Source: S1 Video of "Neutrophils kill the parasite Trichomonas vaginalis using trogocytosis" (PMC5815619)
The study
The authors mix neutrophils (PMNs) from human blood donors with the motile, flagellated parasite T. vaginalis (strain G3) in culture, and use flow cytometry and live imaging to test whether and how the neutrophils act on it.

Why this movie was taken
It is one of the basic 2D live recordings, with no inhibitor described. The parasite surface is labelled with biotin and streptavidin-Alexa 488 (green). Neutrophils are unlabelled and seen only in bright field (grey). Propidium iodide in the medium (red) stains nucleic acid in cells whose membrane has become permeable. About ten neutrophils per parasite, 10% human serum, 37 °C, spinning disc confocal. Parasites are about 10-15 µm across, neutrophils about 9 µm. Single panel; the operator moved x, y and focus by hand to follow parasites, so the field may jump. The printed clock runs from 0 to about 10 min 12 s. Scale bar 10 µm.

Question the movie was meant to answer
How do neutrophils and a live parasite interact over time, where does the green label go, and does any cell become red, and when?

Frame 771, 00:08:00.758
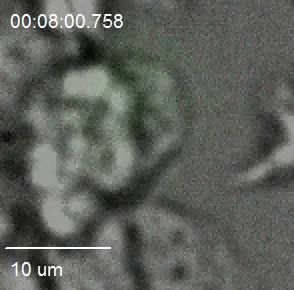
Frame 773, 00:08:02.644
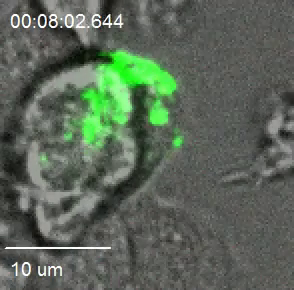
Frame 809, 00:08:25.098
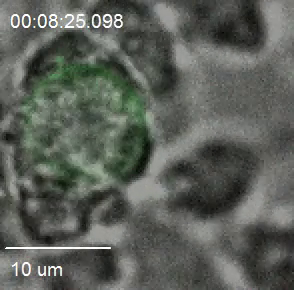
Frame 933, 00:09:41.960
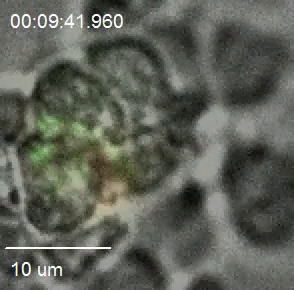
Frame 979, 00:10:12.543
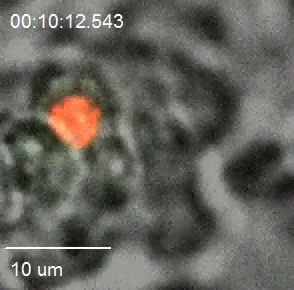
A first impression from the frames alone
Death is an abrupt deflation without obvious prior swelling. The parasite is still about 11-12 µm across at 8:25-9:00. By 9:18 it holds PI and is becoming angular, and by 9:36 neutrophils occupy its former space and only clumps of label remain. A 12 µm sphere holds roughly 900 µm³, so most of that volume leaves this plane within tens of seconds. Pore-driven osmotic lysis would be expected to swell the cell first, and none is evident. Inference: a large tear, possibly helped by collective squeezing from the encircling neutrophils, could empty the cell. If so, mechanical compression is part of the kill and not just biting. A focus change or displacement out of the plane could exaggerate the collapse.

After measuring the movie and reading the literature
Besieged parasite's outline shrinks as membrane fails
In one filmed kill, the visible outline of a parasite held its width, then shrank by about a quarter in about 15 seconds as a dead-cell dye began to enter, but a single optical slice cannot say whether the cell really lost volume, and nothing shows that the neutrophils squeezed it.

First, what is missing. Volume loss needs three-dimensional data, and squeezing needs a force measurement or an inhibitor added after biting. Neither exists here. The change is seen in 1 of 2 filmed deaths; the other, in S2, shows no visible collapse, although patchy label and moving focus make it a weak test. S3 contains no death.

What is seen is narrower than the first reader's claim. In one parasite, held by biting neutrophils for minutes, the green outline stays at 11.1-11.8 µm from 8:51 to 9:08. It falls to 9.3 µm at 9:15, as PI becomes visible, and to 8.3 µm by 9:23. The fall survives a lower threshold and removal of the neutrophil cap overlying the parasite, but not the strictest threshold, which follows only bright patches of rim. The paper's fluorescence panel at 9:23 also shows a small oblong outline around a red nucleus.

Several checks went against my earlier reading. The lengthening that looked like squeezing vanishes when the cap is removed. My focus score barely registers a known focus step, so its steadiness proves little. A neighbour-only detector finds no step during the fall, but is marginal, and it flags frames 911 and 917. Small outlines also occur in 35 of 116 PI-negative frames, nearly all with saturated label; among 48 unsaturated frames there is one.

The late part fails. At 9:58 a focus change reveals a compact red body missing from the planes just before and after. The 9:36 view therefore missed the nucleus, and cannot show that the cell was emptied.

Absence of swelling holds only for the last 28 seconds. Earlier larger readings fall in one focus step, so modest earlier swelling is possible.

I put a real loss of size around the breach at 50%, a tilt or shift in z as main cause at 35-40%, and neutrophil force as the driver at 12%. Cytochalasin D blocks killing, but it blocks biting too.

The paper speaks of membrane breach without measuring size, and Fig 4A appears to picture this very event. Fragmentation of this parasite by neutrophils, failed membrane repair, mechanical damage to tumour cells, and squeezing of soft targets are already in print. What remains new is one width-versus-dye timing in one cell. Fast z-stacks with a cytosolic dye would decide it.

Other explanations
1) The parasite tilts or moves in z, so its section shrinks without volume loss. For: nucleus out of plane, hand focus, weak detectors. Against: no neighbour-wide focus step at 879-909; timing coincides with PI; only 1 of 48 unsaturated PI-negative frames has so small an outline. About 35-40% as main cause, and near certain to contribute after 9:30.
2) Neutrophils actively squeeze the cell open. For: minor axis falls just before PI is visible; cytochalasin D nearly abolishes killing (Fig 3A), but that also blocks biting. Against: lengthening is not robust; PI timing limited by plane; no force measurement. About 12%.
3) Swelling then lysis by complement or pores. For: slow apparent rise to 12.5 µm; iC3b is found on the parasite (paper). Against: the rise falls away in one focus step. About 10%.
4) A late large bite takes volume. Against: no large green piece seen leaving. About 15%; may act together with the best explanation.

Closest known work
Nearest: PMC5815619 (source, opened) pictures this event in Fig 4A. Left as new: only the width-versus-PI timing in one cell.
PMC7536067 (review, opened at passages): cites Rein 1980, 'killing by disruption and fragmentation' (original not opened); death when bites overwhelm repair; tumour-cell trogocytosis thought mechanical through actin-myosin. Same idea, no size timing in passages read.
PMC12345268 (opened, first part): resistance to trogocytic killing goes with membrane resealing.
PMC9319280 (opened at passages): neutrophil trogoptosis, lytic death of antibody-coated tumour cells with mechanical force suggested; different target.
PMC8585483 (opened at passages): macrophages squeeze antibody-coated soft beads; beads cannot lyse.

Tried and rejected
Lengthening as a sign of squeezing: lost when the neutrophil-cap rows are removed. Bright-field focus score as proof of fixed focus: too insensitive. Threshold 0.5 outline: shows no shrinkage, catches only bright rim. Fixed-threshold area over the whole movie: governed by focus and swallowed label. Pre-death swelling: at least partly defocus. Emptying by 9:36: nucleus was out of plane. S2 red-green separation as evidence of tearing: planes differ.

